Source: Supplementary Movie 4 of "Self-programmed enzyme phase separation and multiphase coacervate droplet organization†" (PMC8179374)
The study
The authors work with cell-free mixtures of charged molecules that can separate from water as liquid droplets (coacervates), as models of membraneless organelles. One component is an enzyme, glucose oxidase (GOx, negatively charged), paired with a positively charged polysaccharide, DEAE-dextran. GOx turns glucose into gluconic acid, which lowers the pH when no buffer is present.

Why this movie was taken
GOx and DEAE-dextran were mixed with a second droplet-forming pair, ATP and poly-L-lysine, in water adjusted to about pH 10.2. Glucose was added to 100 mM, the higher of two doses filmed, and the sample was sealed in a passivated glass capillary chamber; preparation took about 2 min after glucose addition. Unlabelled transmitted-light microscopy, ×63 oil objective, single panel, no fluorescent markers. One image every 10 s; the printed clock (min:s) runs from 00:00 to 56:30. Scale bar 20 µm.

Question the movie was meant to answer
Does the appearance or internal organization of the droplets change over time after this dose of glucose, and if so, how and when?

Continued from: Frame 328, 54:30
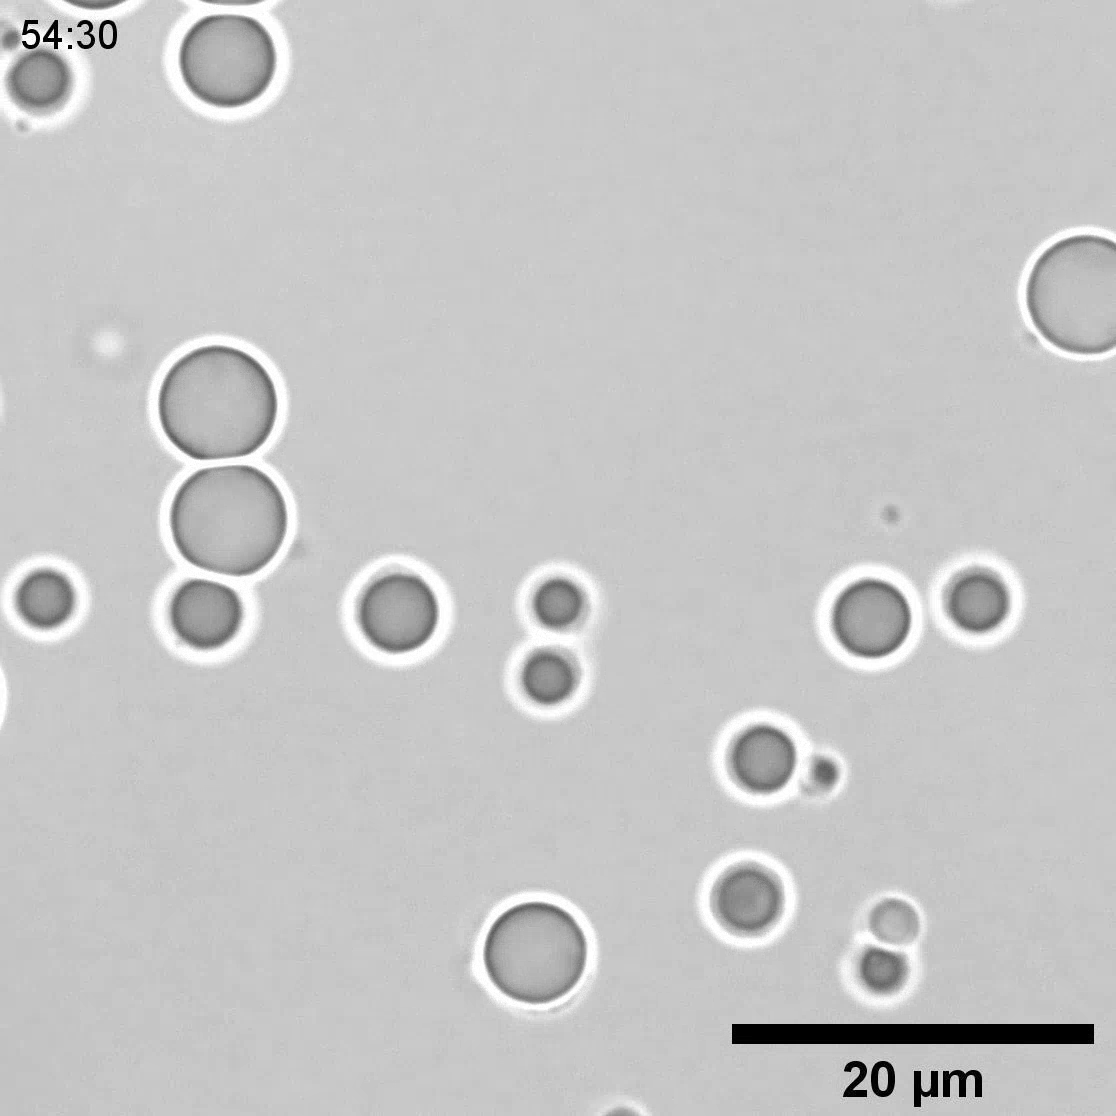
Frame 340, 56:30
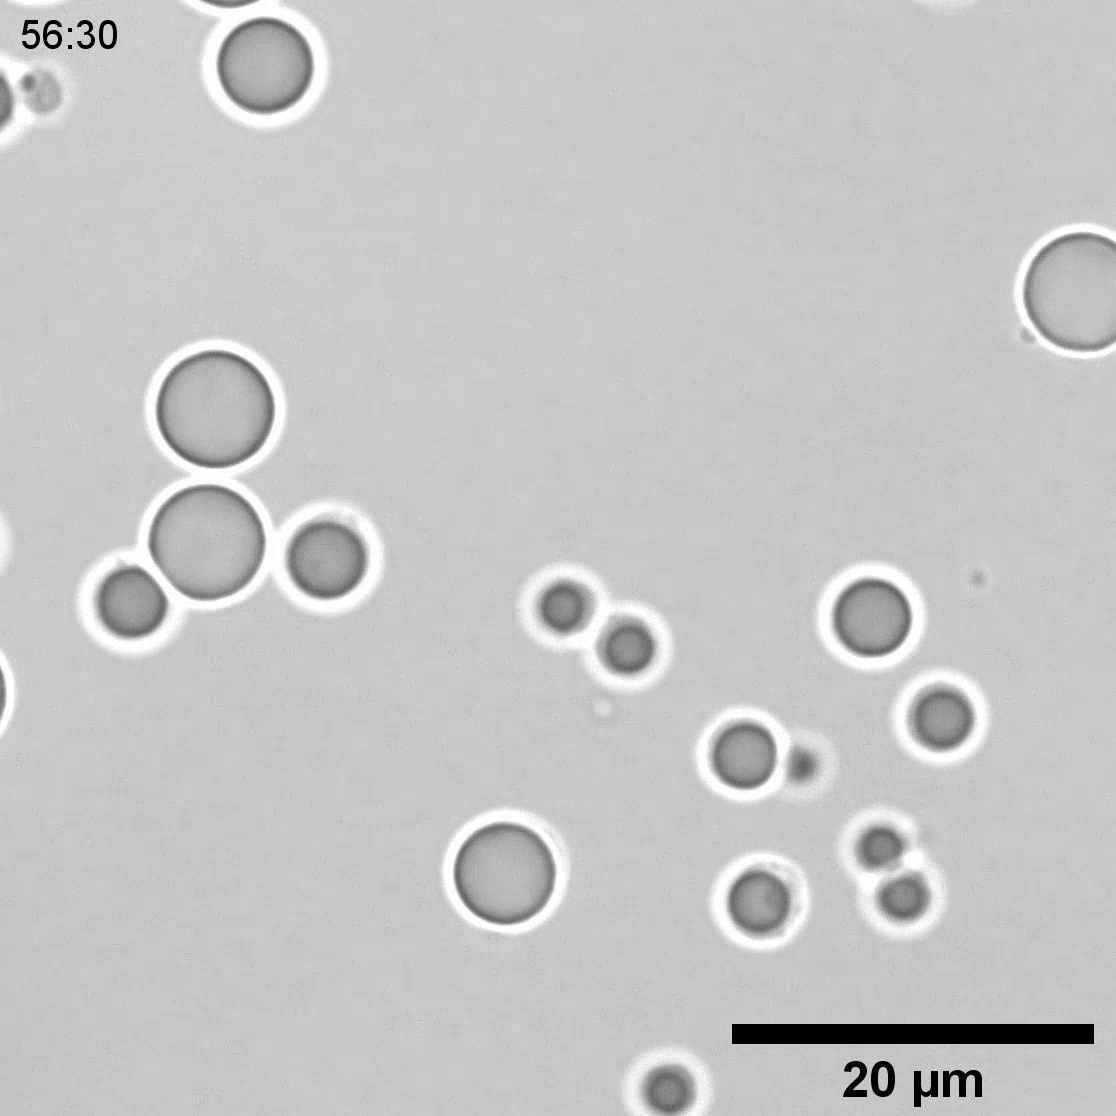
The system ends as it has stood since about 32:40: one condensed liquid, probably ATP/poly-L-lysine, with the largest droplets still near 6.4 µm, no fluid shell returning and no fusion. Gluconic acid has therefore probably stopped building up, perhaps for lack of oxygen, or the remaining acidification stays within this liquid's tolerance.

The lower-right pair tumbles as one, and fine material at its junction makes a residue bridge plausible there. Both members are dark by 54:50, so the paler look was depth, as suspected. Residue does not always capture neighbours, though: the tethered grain comes between its host and the stuck droplet at 55:30, yet they separate by 55:50. The mid-sized droplet likewise touches the large paired one around 56:10, then eases off.

The upper-left cluster now shows a pale granular body with a dark grain, which fits leftover GOx-rich gel or precipitate. Overall, internal organization went from capped to nested to single-phase; pH as the driver remains inferred.

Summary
Two pairs of oppositely charged molecules form two immiscible liquids, and GOx should acidify the unbuffered mixture by oxidizing glucose. At 00:00 several droplets, including the largest, already pair a dark body with a paler cap. The caps enlarge to about 02:40 and flatten into the outline near 03:00; by 03:40 many droplets are nested, with the paler liquid around the darker. Probably, acid recharges the polycations, adding material and letting the paler phase spread. The dark bodies grow too: two of the largest reach about 6.7 µm by 21:30, one of them from 5.3 µm at the start. Shelled droplets fuse, caught at 07:50 and 20:10 and probable at 27:30 to 27:40. From about 25:00 the shells thin, and most are gone by 30:10, while the cores keep nearly their size. The shell is therefore probably GOx/DEAE-dextran, which loses cohesion as GOx nears its isoelectric point (about 4.2; PMC6470914), and the core ATP/poly-L-lysine. A bright pocket in one droplet vanishes between 31:40 and 31:50. Afterwards round, single-phase droplets persist to 56:30, touching and sometimes pairing without visible fusion.

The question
Yes: internal organization goes from capped (00:00) to nested (03:40 to about 24:40) to single-phase (from about 32:00), apart from small surface residues. The movie answers whether and when clearly: compare 00:00, 07:10 and 22:30 with 27:50, 35:00 and 56:30. It answers how only partly. Cap growth, spreading, fusion and selective shell thinning are visible, but neither pH nor composition is measured, so acidification and phase identities are inferred. About 2 min of reaction precede the first frame, so the starting state is missed. In the companion movie at 25 mM glucose, mostly uniform dark droplets gain thin shells or several cores, and these persist to its end at 56:40, so shell loss goes with the higher dose. No glucose-free control was filmed, and droplets settling and drifting through focus limit tracking of individuals.

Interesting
1. Granular residue stays on some droplets after shell loss, including a cluster and a fringe still present at 56:30. The fringe sits on the droplet that held the bright pocket and never lost its pale rim completely. It could be GOx precipitated or gelled near its isoelectric point. Attachment is well supported; identity is a guess. Labelled GOx, an activity assay and raising the pH again would test it.

2. Shelled droplets fuse within seconds, but bare ones do not, even when paired. The central pair joins by 41:40 and tumbles at about 4.1 µm between centres to the end; the lower-left pair keeps its spacing for over 15 minutes. A residue bridge or a thin adsorbed film might hold them together yet block coalescence. Pairing is fairly certain, the mechanism is not. Confocal imaging, zeta potential and added salt would help.

3. The single-phase state shows no change for over 20 minutes. Oxygen in the sealed chamber may have run out well before 100 mM glucose, or this liquid may simply tolerate the acid. I cannot separate these. An oxygen probe with a pH dye, and an oxygen-permeable chamber, could.

